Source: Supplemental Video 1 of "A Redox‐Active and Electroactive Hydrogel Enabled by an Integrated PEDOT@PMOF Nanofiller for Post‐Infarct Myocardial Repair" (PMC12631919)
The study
The authors make alginate-based hydrogels, with or without a cell-adhesion peptide (T16) and nanoparticle fillers, and test them on cultured cells and in rats after myocardial infarction. One test is how cardiomyocytes grow and signal on the different gels.

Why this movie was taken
It is one of four videos (S1–S4) of calcium in neonatal rat cardiomyocytes, isolated from left ventricles and seeded in 2D on hydrogels. The cells are loaded with the calcium indicator Fluo-4 (green, brighter when calcium rises) and filmed by confocal microscopy. Single panel, 30 frames, no labels, clock or scale bar; the frame interval and scale are not stated. The gel is not labelled: from the video order it is probably AlgMA, the plain methacrylated alginate without peptide or filler, but this is unsure.

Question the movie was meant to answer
Does calcium fluorescence in the cardiomyocytes on this gel change over time, how regularly, and how is the timing related between cells in the field?

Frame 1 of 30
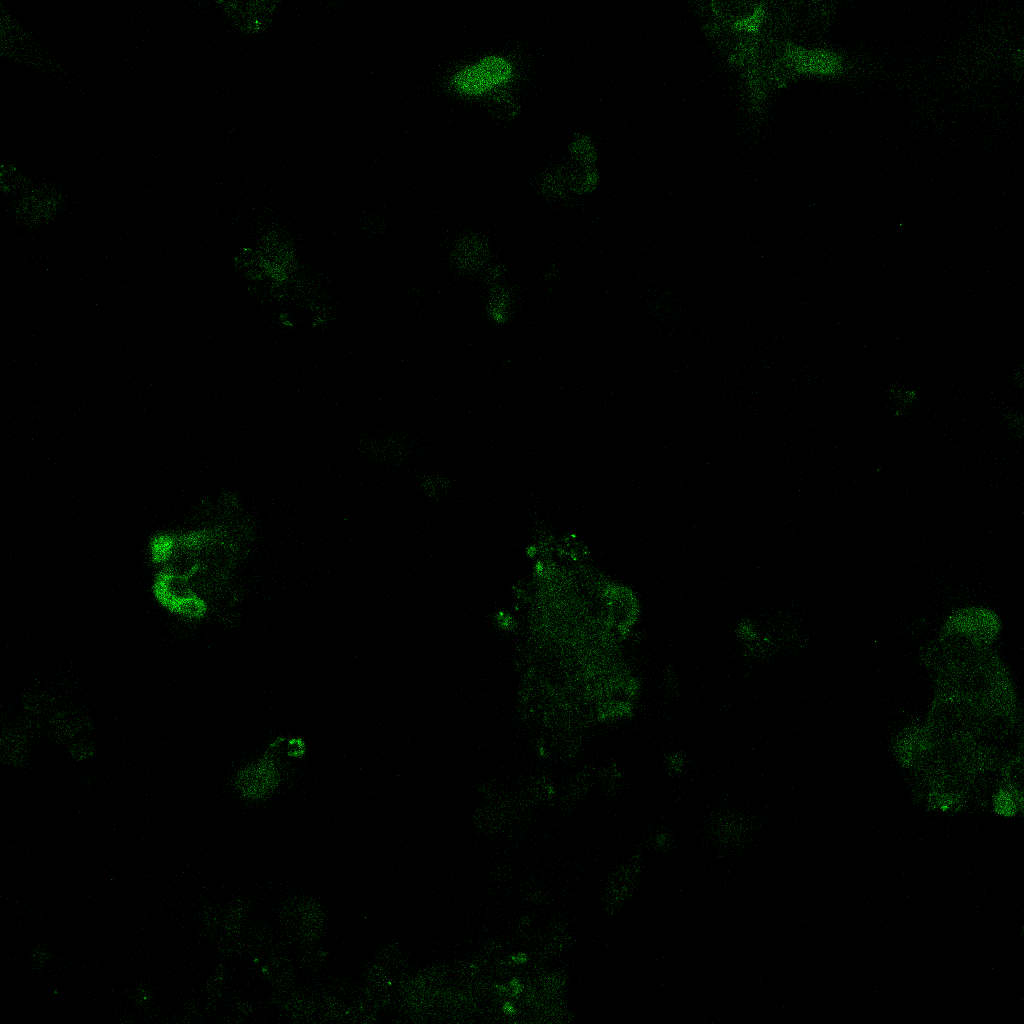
Neonatal ventricular cardiomyocytes can beat on their own: in such cultures, a membrane depolarisation opens L-type calcium channels, the entering calcium triggers more release from the sarcoplasmic reticulum through ryanodine receptors, and SERCA and the sodium-calcium exchanger then clear it so the cell relaxes. Where neighbours touch, connexin gap junctions can pass the depolarisation on, so a coupled group fires together. Fluo-4 reports the resulting cytosolic calcium, and the movie tests whether these cells produce such transients, how regularly, and whether separate groups share a rhythm.

Here the cells have gathered into compact clumps and scattered small, rounded cells, with wide cell-free gel between them and few obvious bridges. That suggests they hold to each other better than to the gel, as would fit alginate without an adhesion peptide, though the gel's identity is uncertain. Electrical coupling is plausible within clumps but would have little route across the gaps.

Fluo-4 is dim and fairly even through the larger clumps, probably near resting calcium, while a few compact cells and curved clump edges are much brighter. Those could be caught mid-transient, be calcium-overloaded and injured, or simply hold more dye; one frame cannot separate these. Bright specks are probably dye in organelles or debris.

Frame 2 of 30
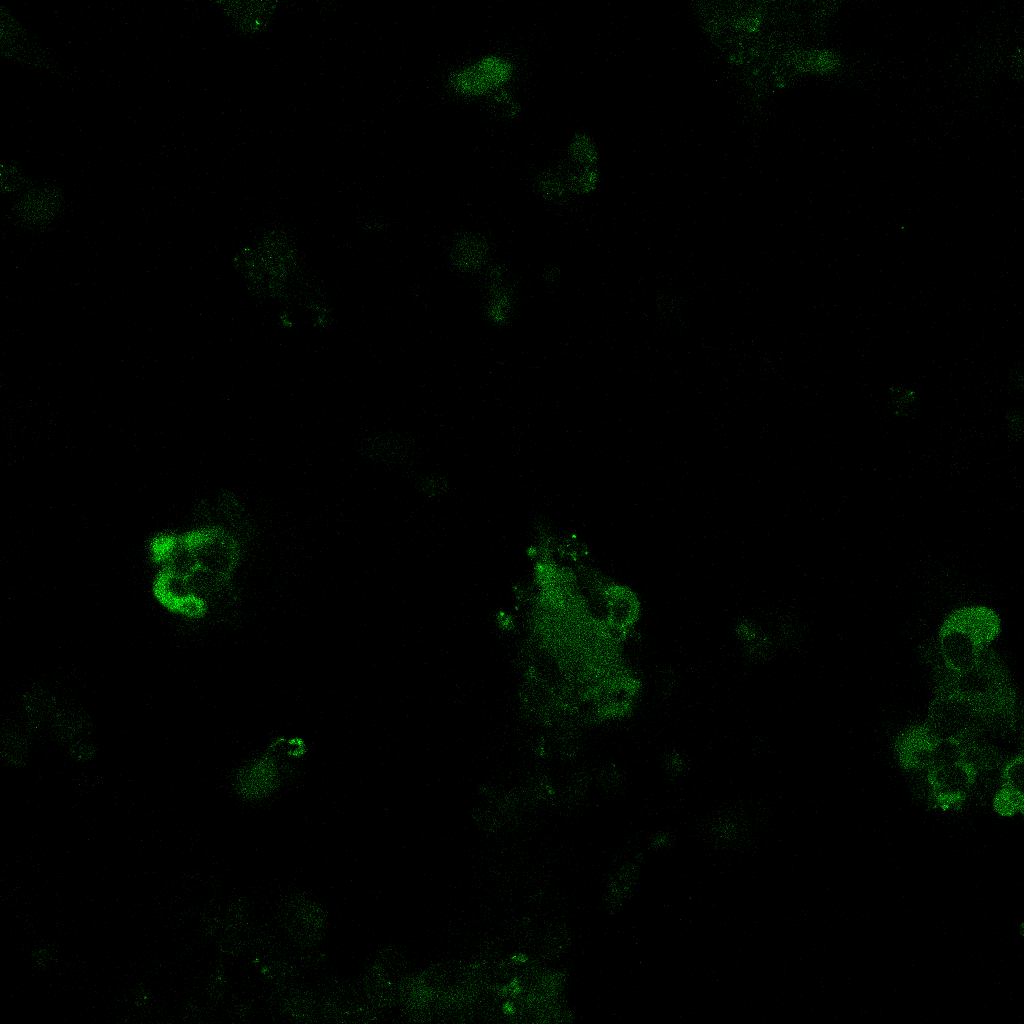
Cytosolic calcium rises in three clumps separated by bare gel, while another cluster goes the opposite way. Fluo-4 brightens through much of the central clump, in parts of the clump to its right, and on the previously dim side of the left clump. At the same time the upper-right cluster dims clearly, as expected if SERCA and the sodium-calcium exchanger are clearing an earlier transient. Many small isolated cells barely change, which argues against a field-wide brightness shift. The upper-right cluster was therefore probably caught mid-transient in frame 1.

The rise is uneven within clumps: bright cytosol now outlines dark round areas where the signal had been more even. These could be nuclei, where calcium often lags the cytosol, unresponsive cells or vacuoles; contraction may also have shifted the clump through the focal plane. The three clumps rising together could be coincidence or hidden coupling, and one interval cannot show a shared rhythm.

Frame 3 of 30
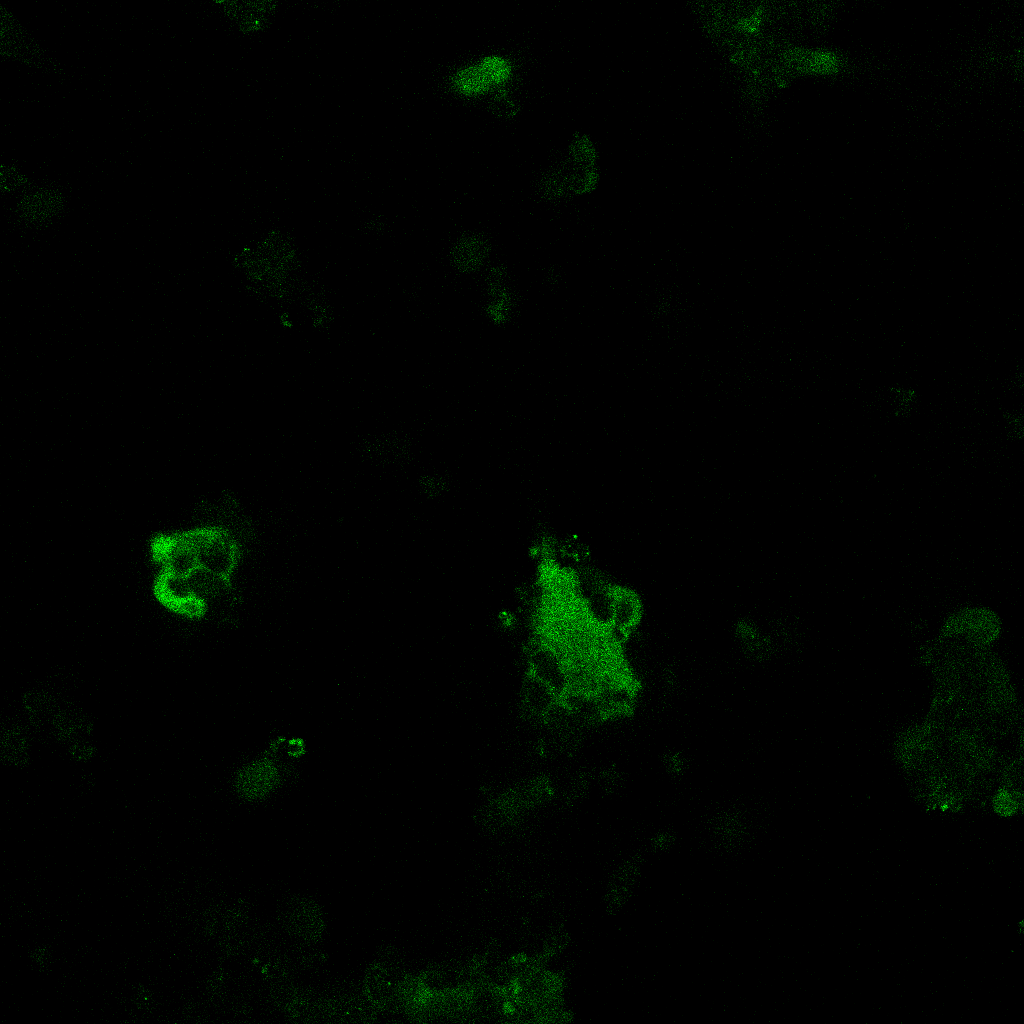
The central clump probably fires a second time while the right clump is clearing its first transient. The right clump's cytosolic calcium falls sharply almost throughout within one interval, as expected when SERCA and the sodium-calcium exchanger clear a transient, so a transient here lasts only about one frame. The central clump instead doubles its signal across most of its body, which is more than one slow transient should do over the same time. Bright granules along its margin are also pulled inward further than in frame 2, a fresh contraction that fits a new beat spreading through coupled cells, probably by gap junctions. The left clump rises further, its bright crescent included, and the bottom cluster, the upper-right cluster and the compact cell near the top brighten modestly.

The right clump may simply not have fired yet, so this mismatch does not rule out a common beat.

In the right clump, the dark round areas fade into an even, dim signal as the surrounding cytosol falls. That favours nuclei or cells that did not share the rise over empty vacuoles, which should stay dark.

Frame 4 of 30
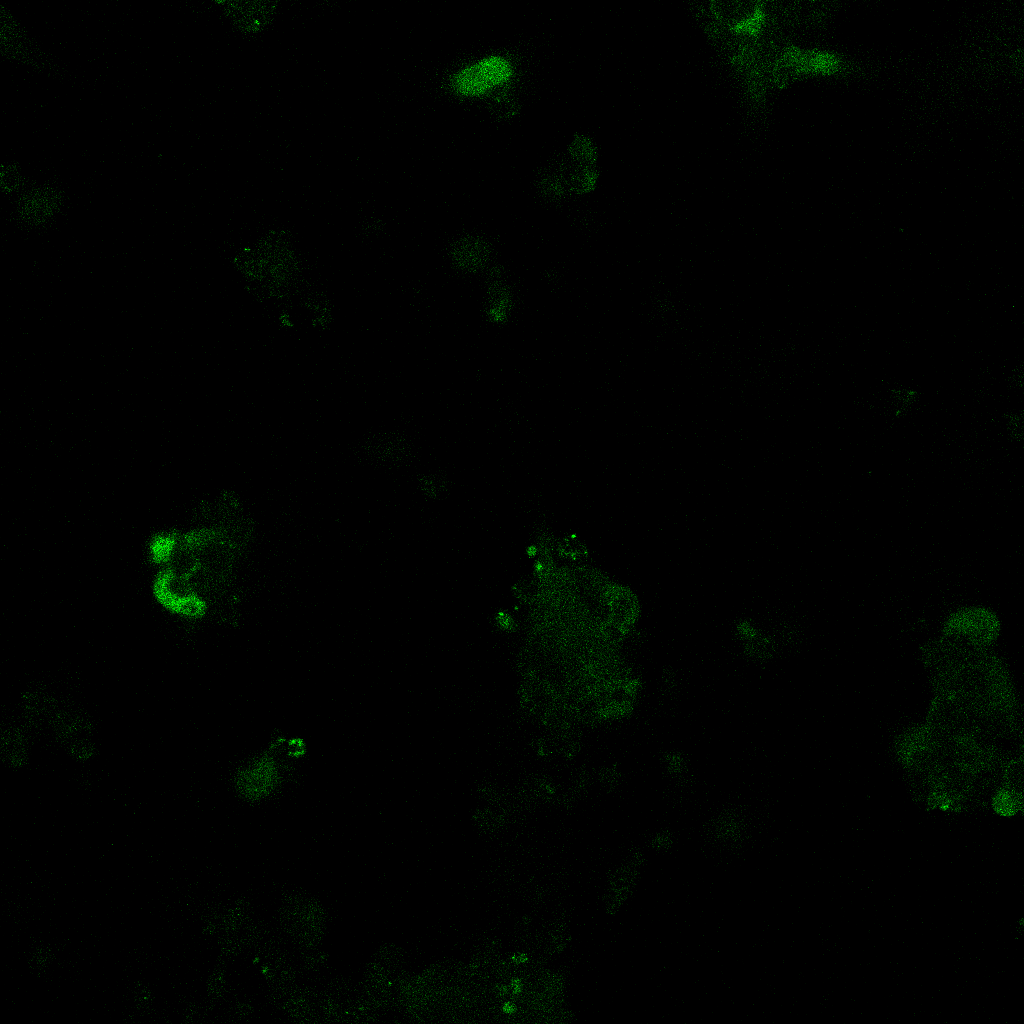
The central clump's cytosolic calcium collapses across nearly its whole body within one interval. Such a joint fall fits a coupled group of cells ending a transient together as SERCA and the sodium-calcium exchanger clear calcium, and the granules on its margin return to their resting places as the cells relax. The bottom cluster and the left clump fall too. The left clump's outer crescent and small bright neighbour take part, rising and falling with the adjoining cells on a high baseline. They therefore cycle, and their brightness is probably extra dye or raised resting calcium.

The upper-right cluster and the compact cell near the top brighten instead, and the right clump's upper lobe gains slightly. This need not mean a separate rhythm. A companion video of the same set shows whole-field firing cut off along one straight line, so each frame is drawn line by line and slowly compared with a beat. The upper-right cluster is scanned before the other groups, so it may be showing here the beat the central clump showed in frame 3.

The central clump's dark round areas blend into an even, dim signal mainly because the cytosol around them has dimmed.

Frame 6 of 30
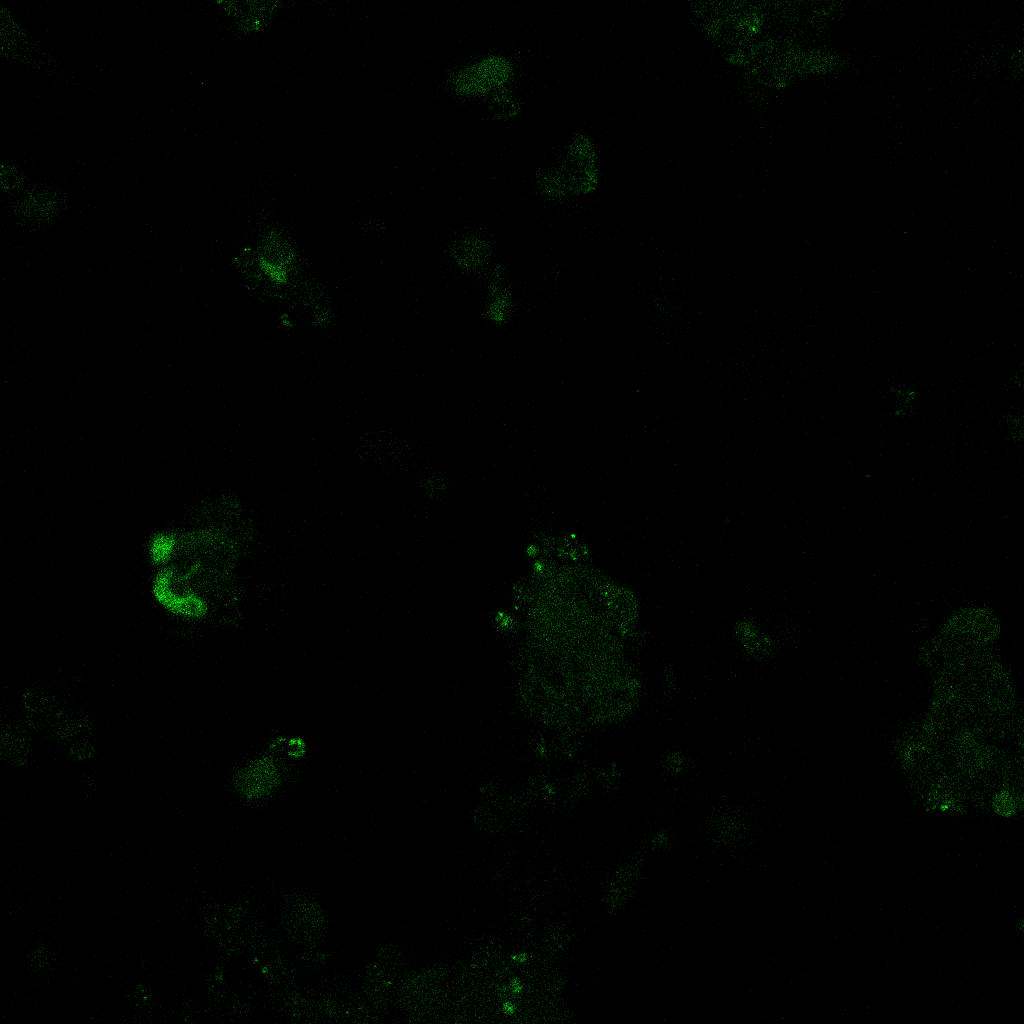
All the active groups are now in the clearing phase of their calcium transients, and no large clump has started a new one. The upper-right cluster loses its bright patches over two steps, ending dim and even. The central clump adds only a slight further fall to its earlier collapse, and the right clump dims slowly, including its upper lobe. A quick drop followed by a slow tail is what SERCA and the sodium-calcium exchanger would produce as calcium nears rest. The left clump's crescent and its neighbour sink a little with the rest of their clump. Bleaching is unlikely to explain the tail, because the isolated cells hold their brightness.

The compact cell near the top also dims stepwise, so its brightness was at least partly raised calcium rather than fixed dye load.

Late in the interval, a curved strip in a small cluster above the left clump brightens while the rest of that cluster stays dim and every large group rests. This is probably one cell firing with poor coupling to its neighbours, or a local calcium wave, and it keeps its own timing.

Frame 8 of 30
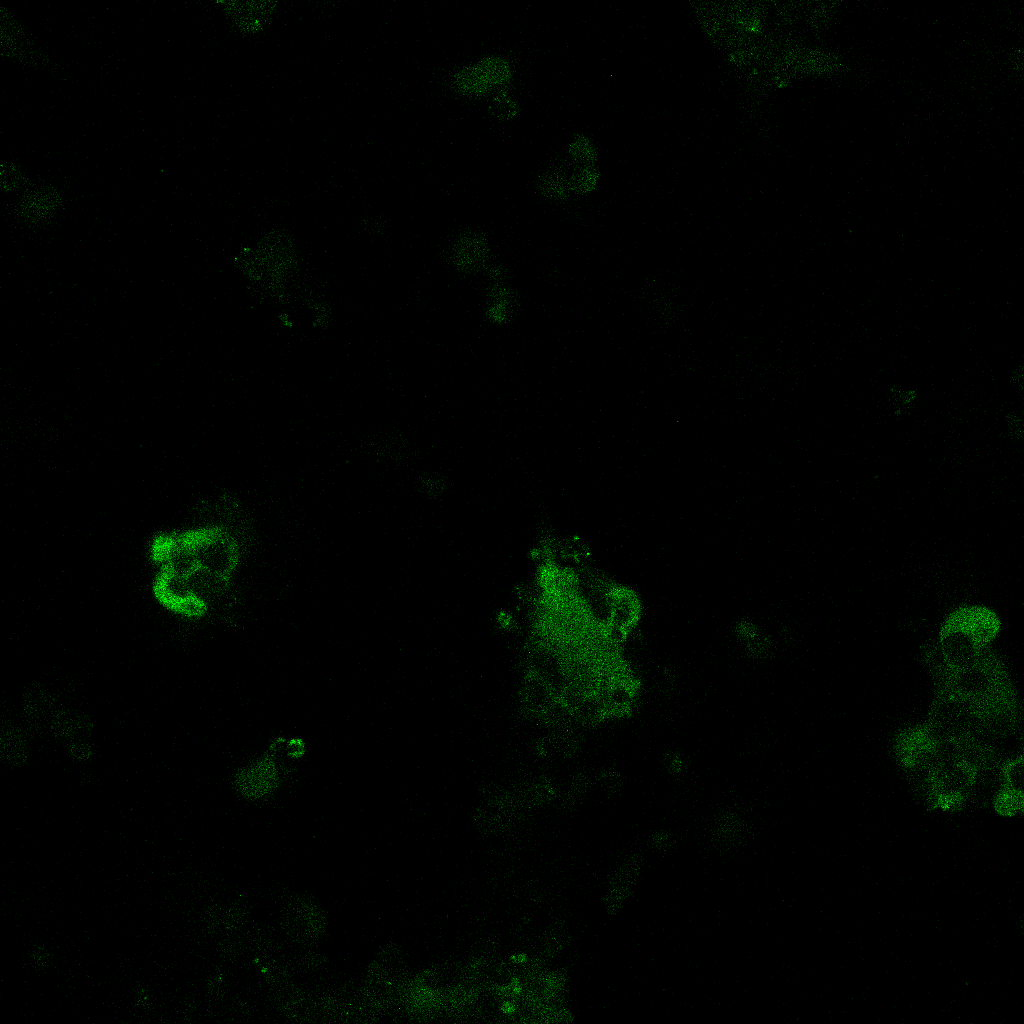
The left, central and right clumps fire again, and the bottom cluster rises with them. All sit near rest for one more frame, then cytosolic calcium jumps in all four within a single interval, as expected when L-type channel entry triggers sarcoplasmic reticulum release. The upper-right cluster, the compact top cell and most isolated cells stay flat, so this is not a field-wide brightness change. The first two lie where the scan passes first, so a beat that began mid-frame would not show in them yet.

The left, central and right clumps also rose together in frame 2. Their onsets may be linked, through thin bridges out of focus or gel pulled by contraction. Two matches could still be chance, and one gap gives no measure of regularity.

Granules on the central clump's margin are pulled inward as it fires, so these cells contract with the transient. The dark round areas stand out again in the central and right clumps because the cytosol around them brightens while their own signal changes much less. The left crescent rises with its neighbours on its high baseline. The strip above that clump has already faded, so it was a brief local event.

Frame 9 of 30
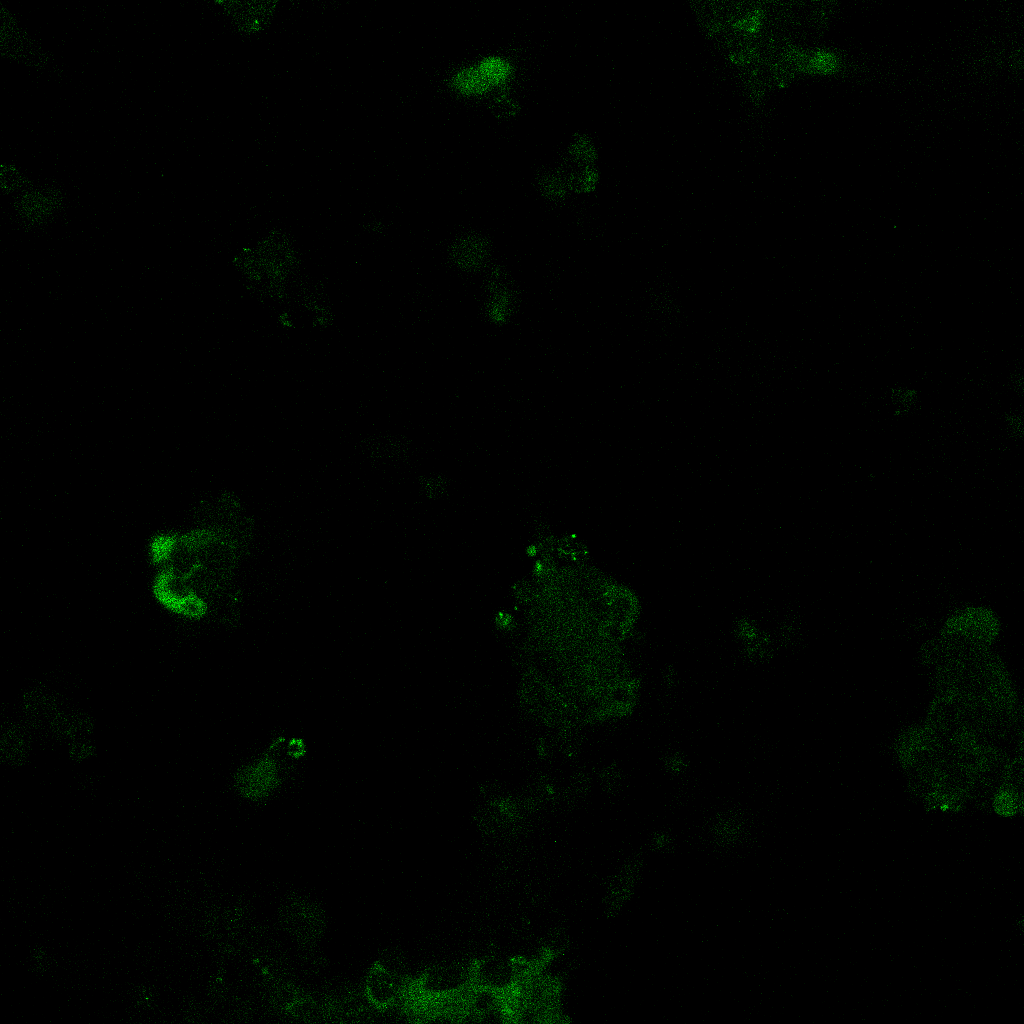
The central and right clumps end their transients together, and a new beat begins before the scan of this frame is finished. Cytosolic calcium drops across most of both clumps within one interval, consistent with coordinated clearance by SERCA and the sodium-calcium exchanger, and the whole left clump falls, its crescent included.

The bottom cluster instead fires strongly. Between it and the central clump, a dim group of cells is bright in its lower half only, with a straight boundary along the scan lines, so calcium rose there while the image was being drawn. The clumps above had already been scanned, and their share of this beat, if they have one, would appear only in the next frame. The bottom cluster's weaker signal in frame 8 was then an earlier beat seen late in its decay, and the present rise is a second beat.

The compact cell near the top and the upper-right cluster brighten too. They are scanned first, so they probably show the frame 8 beat, which started after they had been passed.

Dark round areas blend in as the falling clumps dim and stand out in the bottom cluster as its cytosol brightens.

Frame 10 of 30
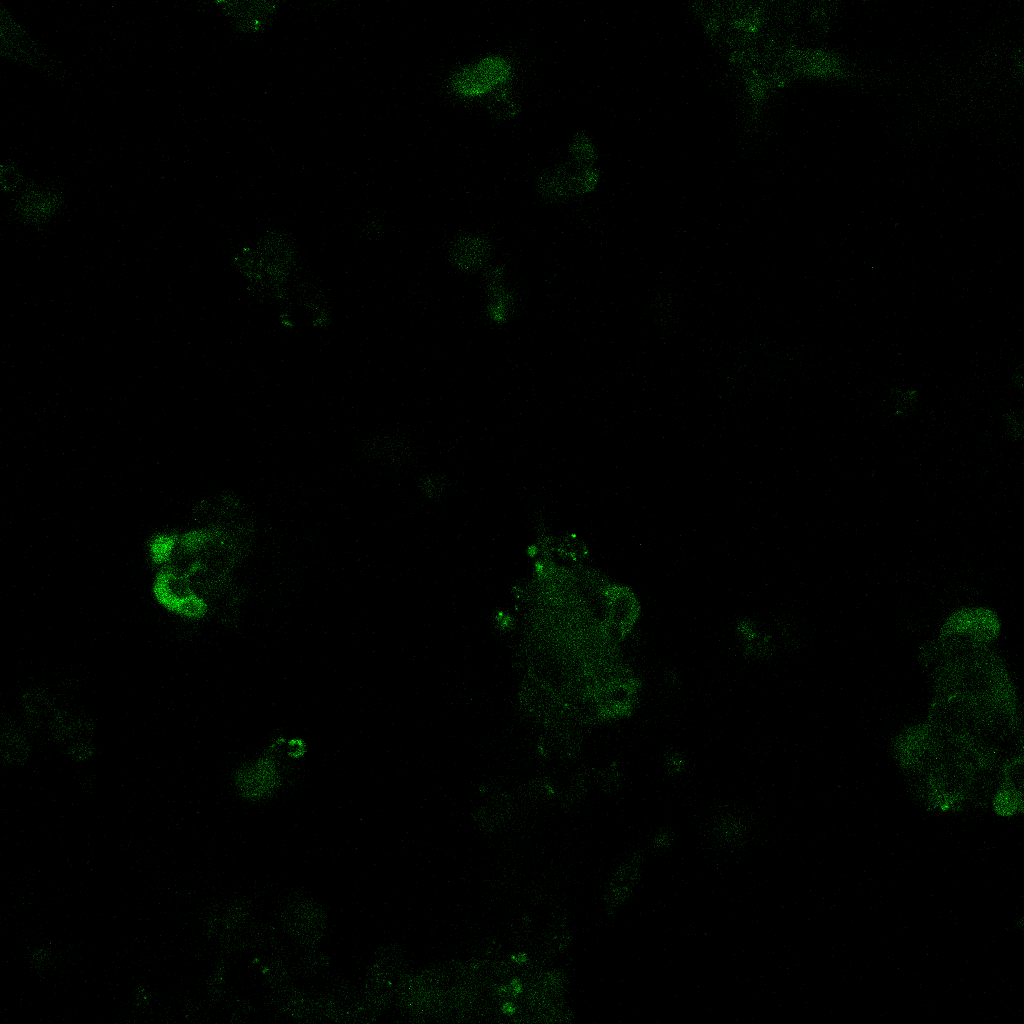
The beat that lit the bottom cluster in frame 9 now shows, partly decayed, in the other groups. The bottom cluster's own cytosolic calcium falls to a dim, even level within one interval, so its cells clear calcium as a group. A few compact bright spots remain and are probably dye-rich bodies or small injured cells.

The central and right clumps and the upper part of the left clump brighten modestly. They had been scanned before that beat began, so by now SERCA and the sodium-calcium exchanger have had most of a frame to lower their calcium. A weak sample of a normal transient is therefore likelier than a weak beat. It follows the frame 8 beat by roughly one and a half frames.

The upper-right cluster and the compact top cell are caught in the act of firing. In both, the part scanned first is dim while the part just below lights up, at almost the same scan line, although bare gel separates them. They fire about 0.3 of a frame after the dim group below the central clump did, which suggests the same beat reaching them with a short delay.

